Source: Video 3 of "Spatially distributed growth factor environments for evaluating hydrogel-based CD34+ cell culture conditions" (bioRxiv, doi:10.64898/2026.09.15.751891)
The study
The authors culture human umbilical cord blood CD34+ cells in bovine fibrin hydrogel (1 mg/mL) inside a square microfluidic chamber, 50 µm high, fed by a media channel along each of its four sides. They image the cells live and count them by software under different media.

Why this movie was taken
It is listed as the StemSpan condition, donor 4, with the same complete expansion medium in all four channels, a control for chips with a different growth factor in each channel. The frames carry no condition label, so this rests on the caption number. Label-free brightfield, 20× tile scans, about 8 min apart. Coloured marks are cells detected by cellpose; colour is relative local cell density, dark blue lowest, yellow highest. Left: whole chamber (7.64 × 7.64 mm). Middle: central region. Right: bottom right corner region (each 670 × 670 µm). Counts are printed above; clock is days:hours:minutes. Jumps mark media changes (around days 1 and 3) and resetting of positions.

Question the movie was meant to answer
How do cell number and local cell density change, if at all, across the chamber over about five days?

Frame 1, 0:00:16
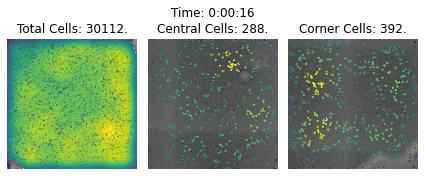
CD34+ cells from umbilical cord blood, a mix of haematopoietic stem and progenitor cells, sit here in a thin fibrin gel. The fibrin mesh holds them in a 50 µm layer, only a few cell diameters deep, while nutrients and cytokines diffuse in from the four side channels. In other cultures, cytokines bring quiescent cord blood stem cells into cycle, and the first division takes longer than the second because cells must first leave quiescence (PMC4359055). Their progeny can stay put as clonal clusters or crawl through the fibrin. With the same complete medium presumably on all sides, no growth factor gradient is imposed, so the test is whether cells expand evenly or whether seeding, supply or migration creates regional differences.

The population is essentially as seeded, although the study reports that imaging starts about two hours after seeding. The 30,112 detected cells, roughly 500 per mm², are close to the 29,200 expected from the stated loading of 10 million cells per mL, so nearly all cells are probably being counted. Seeding is already uneven, with a denser right flank, a patch toward the lower right and local groups in both close-ups; the corner holds 392 cells against 288 centrally. These groups are too early to be clones and probably reflect uneven mixing or flow before the gel set. The low-density rim may partly come from density estimation at the boundary. Corner and centre should therefore be compared by fold change.

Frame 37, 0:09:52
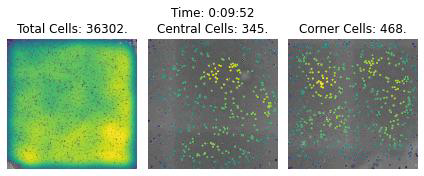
The population shows no sustained growth for nearly five hours, then begins to expand. Detected cells drift up to 31,757 by 3:44, fall 4% in a single 16-minute step as the image background shifts, and bottom out at 30,085 at 4:32; a loss so sudden is probably a change in detection. From there the count climbs steadily, from 30,771 at 5:04 to 36,302. Read purely as division, that rise implies a doubling time near 20 hours, early for freshly stimulated, quiescent cells. Cord blood CD34+ cells include a G1 fraction as well as G0 cells (PMC3049784), so some progenitors were probably primed when seeded. Newly visible cells are a weaker explanation, because the starting count already matched the number loaded. No individual division can be resolved here.

The gain is about 20% in the whole chamber, the centre and the corner alike, so the region nearest the channels shows no growth advantage and seeding differences persist. The dense lower-right patch broadens on the relative density map. Within the close-ups, most local groups loosen and re-form over an hour or two, suggesting cells crawl through the fibrin, although intermittent detection probably contributes. An upper central group, present since seeding, stays in place, so mobility does not erase every group.

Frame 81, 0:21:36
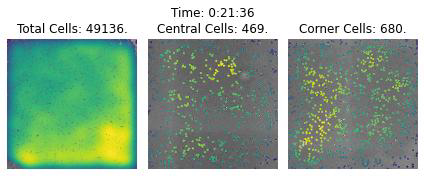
The CD34+ population keeps expanding, and steady growth over nearly 12 hours makes a passing focus change an unlikely explanation. Detected cells rise from 36,302 to 49,136, about 1.6 times the starting number, with a mean doubling time near 27 hours. Through about 16 hours the population gains a nearly constant 1,000 cells per hour, then about 1,200. This would fit progenitors entering division asynchronously, probably with many cells not yet divided. Since the starting count already matched the number loaded, late detection of seeded cells could add little of this gain.

The earlier evenness is weakening: the corner gains 45%, against about 35% in the centre and the whole chamber. Its lead opens before about 16 hours; afterwards corner and centre grow at similar rates within counting noise, so a sustained supply advantage is not shown, and local migration could explain it. On the relative map, the dense lower regions increasingly stand out from the upper left. Corner groups merge into a persistent dense band, while a second central group forms and disperses within hours, suggesting crawling rather than fixed clones.

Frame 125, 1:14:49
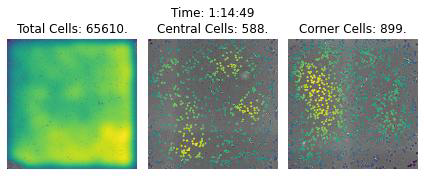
The CD34+ population passes twice its starting number, reaching 65,610 (2.18-fold). Because the starting count matched the number loaded, some lineages have probably divided at least twice. The rise is interrupted only across the unrecorded five hours that probably hold the day-1 medium change: 54,682 cells before it, at about 1,500 per hour, and 54,898 after it, with growth then resuming at once at about 1,275 per hour. Some 7,000 expected cells are missing. Washout or a pause in division could explain this, but reset position and focus could also cost detections; the study's gradient chip, same donor, likewise shows no gain across this gap. Relative growth afterwards is modest, doubling in about 33 hours, without the acceleration expected if most cells were cycling fast.

The corner's 32% gain now matches the chamber's 34%, while the centre gains 25%, so the corner keeps pace with the chamber and the centre begins to fall behind. The lower-left hotspot fades and the upper left recovers in one step across the gap, so part of the earlier regional contrast was probably a detection effect; the right flank stays dense. The corner's dense focus and the upper central group persist for hours, mixing stable local groups, possibly clonal, with the crawling inferred earlier.

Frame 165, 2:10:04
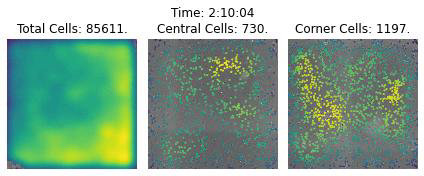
The CD34+ population still expands, but its relative growth is slowing: 65,610 detected cells become 85,611 (2.84-fold from the start) at roughly 1,040 net cells per hour, and the mean doubling time lengthens from about 33 to 50 hours. Recording pauses for nearly eight hours from 1:17:44, yet the count resumes at 76,622, on the same slope, so here the gap leaves no step in the total. More cells are producing no more new cells per hour. Probably only a fraction is cycling, or losses by death or exit are rising; medium depletion before the day-3 change, or crowded cells being missed, could also contribute. A rebound after that change would favour depletion, unless refocusing coincides with it.

The corner gains 33%, the chamber 31% and the centre 24%, so the corner keeps a nearly constant share of all cells while the centre falls behind. In the final eight hours the centre adds about 6%, against 11% for the chamber. The interior and left fade only in relative density, since the centre still gains cells. Poorer interior supply, migration or local inheritance of seeding could explain the lag. The left flank's sparsity is weak evidence either way, because regional contrast already shifted when imaging was reset on day 1. The corner band and upper central group persist, while a second corner group emerges.

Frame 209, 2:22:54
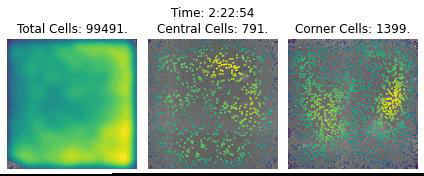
The CD34+ population keeps expanding without regaining relative speed: 85,611 detected cells become 99,491 (3.30-fold from the start), still roughly 1,080 net cells per hour, while the mean doubling time lengthens from about 50 to 59 hours. Depletion before the imminent day-3 medium change, a shrinking cycling fraction, rising losses or missed crowded cells all remain possible.

The corner gains 17%, matching the chamber's 16%, and grows with it throughout apart from counting noise of a few per cent. The centre gains only 8% and is nearly flat until about 2:18, so its share of all cells keeps falling. Regional difference therefore now means a lagging interior more than a favoured corner. Weaker supply of cytokines or nutrients to the interior would fit, as would net migration outward; neither is measured here.

The left corner band reshapes without becoming denser, while the right group gains cells until the two are about equal and the right becomes the more concentrated. The upper central group persists while its neighbours come and go, consistent with lasting local groups among mobile cells.

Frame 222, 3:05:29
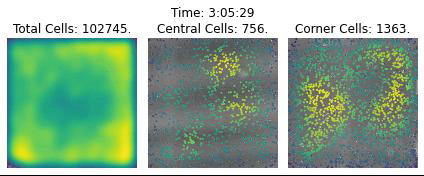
The CD34+ population keeps expanding until 3:02:06, reaching 103,747 at about 1,330 net cells per hour, a doubling time near 53 hours. It then reads 102,745 after a gap of about three hours that probably contains the day-3 medium change. Washout, death or altered detection could explain the small drop, and any rebound from fresh medium cannot yet be judged. The study's gradient chip, same donor, loses about a fifth of its count across the same gap, so the procedure itself probably contributes.

Across that gap the left flank and lower-left corner become relatively dense, while the right flank and middle lose relative density. Division or crawling over millimetres is too slow for this. Cells carried by the exchange are possible, but the main central and corner groups stay in place, so resetting position and focus more likely changed which regions were undercounted.

The sparse left flank is therefore unsafe evidence against a channel-side advantage: cells now appear denser around the periphery, and the corner stands at 3.5-fold its start against 2.6-fold centrally. Better supply could contribute, since the centre was lagging before the gap. But the centre also loses about 7% within it, as uneven lighting appears there, so part of the present difference may be a detection step.

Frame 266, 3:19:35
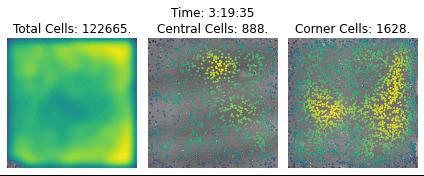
The CD34+ population passes fourfold expansion (122,665 detected cells, 4.07-fold), but fresh medium brings no lasting chamber-wide rebound. The count climbs at about 2,600 cells per hour for roughly three hours, then settles near 1,080. Averaged from before the day-3 gap, the gain is also about 1,080 per hour, so the dip and quick recovery probably reflect cells briefly missed by detection. The study's gradient chip recovers after its own day-3 drop although it shows no net growth over days 2 to 5, which supports that reading. This weakens medium depletion as the main brake on the whole chamber: relative growth continues to slow, with a doubling time near 75 hours late on. A smaller cycling fraction, more losses or missed crowded cells remain possible.

The centre stops falling behind. After about 3:08 it gains roughly 1.1% per hour, against 0.9% for the chamber and 0.8% for the corner. Fresh medium may have briefly relieved the interior, but recovery of central cells missed at the reset would look the same. At 4.15-fold the corner is close to the chamber average, so the idea of poorer interior supply rests on the centre's earlier lag (now 3.08-fold). The lower-left hotspot fades relatively while the right corners stay dense.

The corner's right band and the upper central group persist; the left corner group loosens and re-forms, consistent with crawling around lasting groups.

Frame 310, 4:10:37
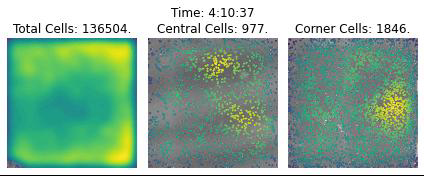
The CD34+ population reaches 136,504 cells (4.53-fold), but its expansion is now slowing in absolute terms too: net gain falls from about 1,100 cells per hour before 4:00 to about 850 afterwards, a doubling time near 110 hours. Fewer divisions per cell, perhaps as progenitors differentiate, or rising losses or missed cells could each explain this.

The centre nearly plateaus, gaining only 3% after 3:21:46 while the chamber gains 9% and the corner 11%. Because the corner holds almost twice as many cells in the same area, local crowding alone is a poor explanation for the centre's slowdown. Weaker supply far from the channels fits better, especially as the pause comes more than half a day after fresh medium, although uneven lighting may still hide central cells.

In the corner, the right band contracts to a compact focus that now sets the top of the local density scale. The left group fades from view by 4:00 mainly in relative terms: its area keeps about the same cover of cells while the right and the space between gain more. It probably blends into filling surroundings rather than dying or emptying out. The upper central group persists.

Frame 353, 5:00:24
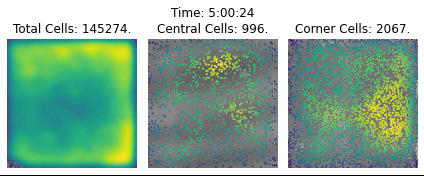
The CD34+ population ends near fivefold expansion (145,274 cells, 4.82-fold, about 2.3 net doublings), with growth lower but not stopped: about 640 net cells per hour, a doubling time near 150 hours. The gain is still easing, from roughly 700 per hour before 4:17 to 580 in the last hours, but additions still outpace losses.

The slowdown is regional. The corner gains 12%, reaching 5.27-fold, against 6% for the chamber, and grows at least as fast late in the interval as early. The centre rises from about 960 to 1,025 cells by 4:21, then slips back near 1,000, extending its near-plateau beyond a day. The corner grows faster at twice the central density, again arguing against crowding as the main brake. Cytokines or nutrients consumed by outer cells before reaching the interior could explain the denser periphery, but inward supply was not measured. Migration is an alternative: in the study's close-up of a channel edge, same donor and medium, cells come to line the gel boundary thickly and a few lie in the channel beyond. Uneven central lighting may also still hide cells.

The compact right corner focus broadens, consistent with local division plus crawling, and the left group partly re-emerges. The upper central group persists. It was present at the first frame, before the uneven lighting, and has held a roughly constant share of central cells, so it has grown with its neighbourhood rather than as one expanding clone.

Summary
Cord-blood CD34+ stem and progenitor cells live in a thin fibrin mesh that they can crawl through, fed by diffusion from four side channels. Net growth reflects division minus loss, with detection adding error. The first count, 30,112, is close to the 29,200 cells expected from the stated loading. The population shows no sustained growth for nearly five hours, reaches 49,136 by 0:21:36, passes twofold by 1:14:49 and ends at 145,274 (4.82-fold) at 5:00:24. Relative growth slows: the doubling time lengthens from about 27 hours on day 1 to about 59 before the day-3 medium change and 150 at the end. Fresh medium on day 3 brings no lasting chamber-wide rebound. Net gain holds near 1,000 cells per hour until day 4, then falls to about 600. In the study's gradient chip, same donor, the count instead peaks near 41,000 at two days and then declines, so the complete medium goes with more sustained growth.

The corner pulls slightly ahead on day 1 and then grows nearly in step with the chamber. The centre lags from day 2, keeps pace for about half a day after the day-3 change, and nearly plateaus after 3:21:46. Locally, groups loosen, merge and re-form within hours, suggesting crawling, while a few persist. A shrinking cycling fraction, rising losses and poorer interior supply are all possible causes of the slowing.

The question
Cell number rises 4.82-fold across the chamber, but unevenly: 5.27-fold in the corner (392 to 2,067) and 3.46-fold in the centre (288 to 996). The corner-to-centre ratio grows from 1.4 at 0:00:16 to 1.8 at 2:22:54 and 2.1 at 5:00:24. The centre's share of all cells falls by nearly 30%, while the corner's rises by about 10%. Seeding irregularities dominate the first map; by 3:19:35 and 5:00:24 the interior is relatively sparse, though it still holds more cells than at the start.

The movie answers partly. Overall expansion is clear, and the centre's lag appears before, as well as after, the lighting changes. Its size is less certain: the total stands still across the day-1 gap, and the regional map jumps at the day-1 and day-3 resets of position and focus, with the centre losing about 7% at the second. The map is also relative, and this is one chip from one donor. If the StemSpan label is right, uniform medium did not produce uniform density.

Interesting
1. The interior stops gaining while a corner at twice its density keeps growing. Outer cells may consume cytokines or nutrients before these reach the centre; fifty million cells per millilitre, estimated from final count and chamber volume, makes this plausible. Cells could also migrate outward: in the study's close-up of a channel edge they line the gel boundary thickly, and a few lie in the channel. Moderately sure of the pattern, unsure of the cause. Test: seed at lower density, map oxygen and cytokines, track cells near the edge, and stain nuclei and EdU at the endpoint.

2. The count rises between five and ten hours, early for quiescent cells, and the gradient chip rises at a similar time. Cord blood CD34+ cells include a G1 fraction (PMC3049784), so some progenitors may have been primed already. Late detection of seeded cells is less likely, because the first count matched the number loaded and the study reports that mean cell diameter falls over the culture. Low to moderate confidence in division. Test: track single cells with a division dye or FUCCI reporter.

3. The upper central group is present at the first frame, before the uneven lighting, and persists for five days at a roughly constant share of central cells, in a gel whose cells crawl visibly in the study's close-up. Seeding, preferred fibrin sites or local signals could hold it; one expanding clone is unlikely. The left corner group seems to disperse late, but its density holds while its surroundings fill in. The gap between the two corner groups follows a brighter stripe in the tiled image, probably a seam, so imaging may sharpen it. Moderately sure cells are mobile; low confidence in what anchors the group. Test: multicolour lineage labelling with fibrin imaging, and CXCR4 blockade to test signalling.

